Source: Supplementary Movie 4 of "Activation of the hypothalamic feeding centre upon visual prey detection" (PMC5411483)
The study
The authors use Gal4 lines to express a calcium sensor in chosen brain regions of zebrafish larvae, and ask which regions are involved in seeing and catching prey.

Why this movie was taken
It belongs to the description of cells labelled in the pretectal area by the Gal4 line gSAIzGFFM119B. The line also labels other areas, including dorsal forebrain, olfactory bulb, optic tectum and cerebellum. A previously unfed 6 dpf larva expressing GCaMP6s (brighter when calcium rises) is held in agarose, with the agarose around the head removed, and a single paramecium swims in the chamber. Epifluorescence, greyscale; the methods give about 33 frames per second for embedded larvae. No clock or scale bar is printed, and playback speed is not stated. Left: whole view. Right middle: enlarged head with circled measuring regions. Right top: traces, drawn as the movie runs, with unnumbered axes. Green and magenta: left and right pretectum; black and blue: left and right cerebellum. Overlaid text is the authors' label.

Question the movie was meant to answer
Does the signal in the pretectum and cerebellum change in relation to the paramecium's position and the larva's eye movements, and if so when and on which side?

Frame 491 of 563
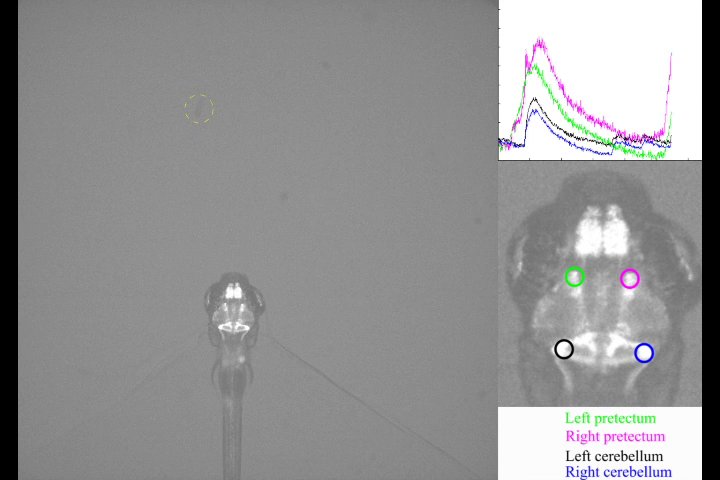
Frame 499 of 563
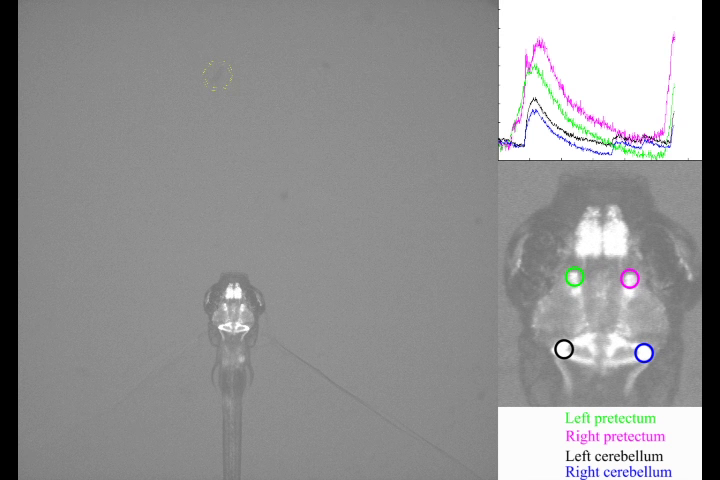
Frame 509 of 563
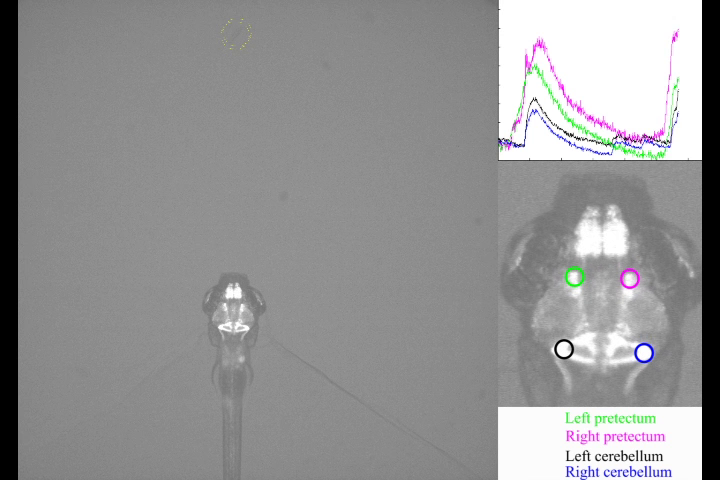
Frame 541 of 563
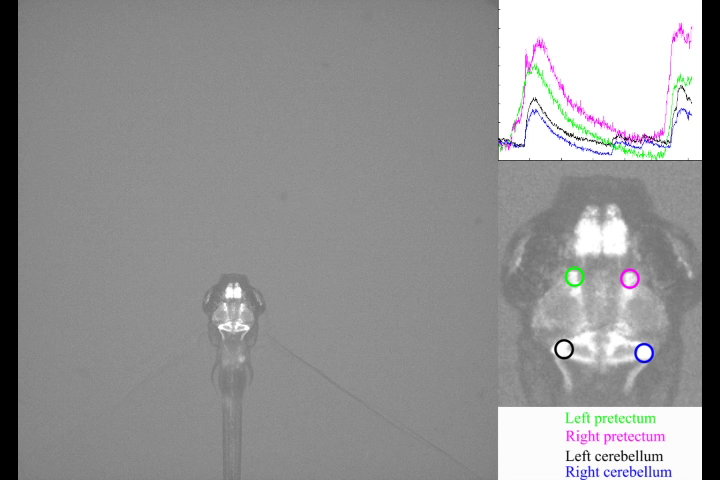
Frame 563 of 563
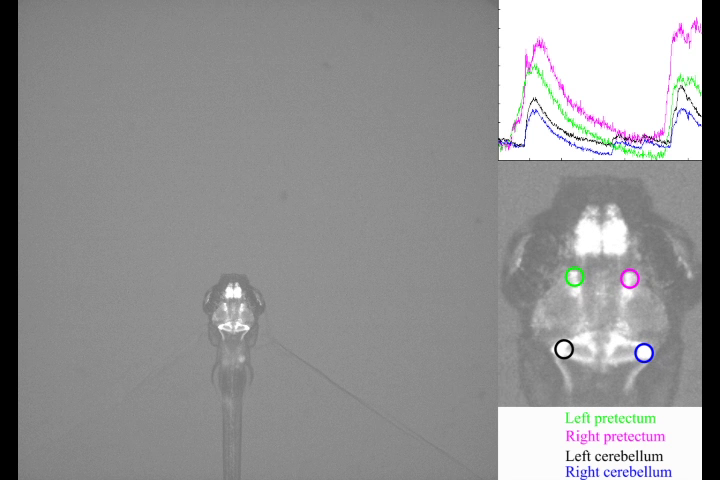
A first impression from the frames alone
Right pretectum stays at a fluctuating plateau after prey leaves the camera's field. Seen: the prey ring is gone by about frame 519. The right pretectal trace holds a plateau, dips and recovers to the last frame, while the left sags. After the first hunt, both sides fell smoothly. The head is still and the eyes are converged. Inference: passive GCaMP6s decay does not produce a plateau with recovery, so some right pretectal cells probably keep firing. Possible drives are distant prey still seen ahead, a one-sided persistent hunting or working-memory-like state for the side where prey was last approached, or feedback from the converged posture. The first hunt argues against posture alone, since its signal fell while convergence was held.

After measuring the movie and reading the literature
Prey-detecting brain area brightens again after prey leaves view
In one hunt by a tethered fish larva, a prey-sensitive brain area on the right stayed bright and brightened again within about two seconds of the prey swimming out of the picture, perhaps because the fish could still see it ahead, which the recording cannot show.

The decisive test cannot be run: no recording shows where the prey was after it left the picture.

What is seen is real. A larva held in agarose hunts one paramecium twice. In the second hunt the prey leaves the top of the picture at about frame 518. The right pretectal trace goes from 128 plot pixels to 115-119, then back to 128-132 by frames 542-554. An exponential fitted to the fall after hunt 1 predicts 95 and 85 for the last two intervals; 134 and 131 are observed. My own ROI shows the late rise on the right and not the left, with no head jump. A codec refresh coincides with the step, but five other refreshes give smaller changes, and the authors' trace has the step too. Two limits: the first ten frames fit passive decay, and the left also holds until about frame 547. Only 45 frames, under about two seconds, follow the exit.

Why it happens is inferred. The prey left the camera's view, not necessarily the fish's. It exited 2.4 degrees from straight ahead, where the paper's average right pretectal rise is largest, at an estimated 3.4 mm and 2.5-3.4 degrees across, near the best spot size. Hunt 1 is not a fair control: its signal began to fall with prey still in the picture but abeam.

Movie 5, without eye convergence, gives two more exits. In one, the right trace rises from 44 to 51 about 18-31 frames after the prey leaves at -16 degrees, confirmed in pixels without head motion. In the other, at +32 degrees, both sides rise slightly. In all, the signal rises in 3 of 3 forward exits, clearly in 2 of 3, and in 0 of 1 backward exit. These may be one animal.

Evidence against my reading: both clear rebounds are on the right, although prey left on different sides of the midline, so opposite-side preference explains only 1 of 3 clearly. Prey swimming straight away moves slowly across the retina, which these cells favour less (Fig. 2h).

I put unseen but visible prey at about 65%, a persistent internal state at 10-13%, and a spontaneous or right-biased burst at about 10%. Hunting posture alone is unlikely. The source paper reports frontal tuning and responses without convergence but maps only prey within the field. Sustained hunting states are discussed elsewhere (PMC6557330; PMC6783268). A wider view, or virtual prey switched off, would settle it.

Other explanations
1. Persistent or re-ignited internal state without visible prey (memory-like, or isthmic feedback): about 13%. For: activity outlasts visible prey; eyes stay converged in Movie 4. Against: a clear right rebound in Movie 5 without convergence (1 of 2 exits); true prey absence never established.
2. Spontaneous burst or a bias of the right cells: about 10%. For: 2 of 2 clear rebounds are on the right, whatever the prey side. Against: both come about 20-25 frames after prey leaves ahead, and not in the long prey-free gap of hunt 1 decay.
3. Motion, codec or display artefact: about 5%. For: refresh at 541. Against: the step exceeds five other refreshes, is in the authors' plot, no head jump.
4. Posture feedback: about 4%. Against: eyes converged to about 349 in hunt 1 while signal falls; Movie 5.
5. Passive GCaMP6s decay alone: about 3%; accounts for frames 519-528 but not for 134 and 131 later.

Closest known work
Nearest: PMC5411483 (source, opened): same cells, frontal tuning, responses without convergence; it does not treat time after prey leaves the field. What is left as new is one clear off-field rise per movie in two movies, cause untested.
PMC6557330 (Henriques 2019, passages opened): nucleus isthmi active after hunt onset, proposed feedback to tectum and pretectum to sustain pursuit; the passages read do not show pretectal activity outlasting prey.
PMC6783268 (Antinucci 2019, passages opened): pretectal cells of another line active at convergence; stimulating one cell sustains hunting without prey.
PMC4281881 (Semmelhack 2014, passages opened): AF7 prey pathway; no post-stimulus persistence in the passages read.
PMC4386024, PMC7550190, PMC7561350: search results only, not opened.

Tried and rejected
Codec refresh (five others compared); head motion in both movies; background change; unmarked prey still in view in Movie 4 (search with positive control); passive decay; posture feedback. Dropped from my first version: the claim that the rebounding side is opposite the prey each time; only 1 of 3 exits clearly fits. The unmarked-prey search in Movie 5 is not usable: it locked on the frame border and fish edge, and failed its positive control in the first pass. One registration call failed and was replaced by a fit that recovered an imposed 0.7, -0.4 px shift as 0.65, -0.43.

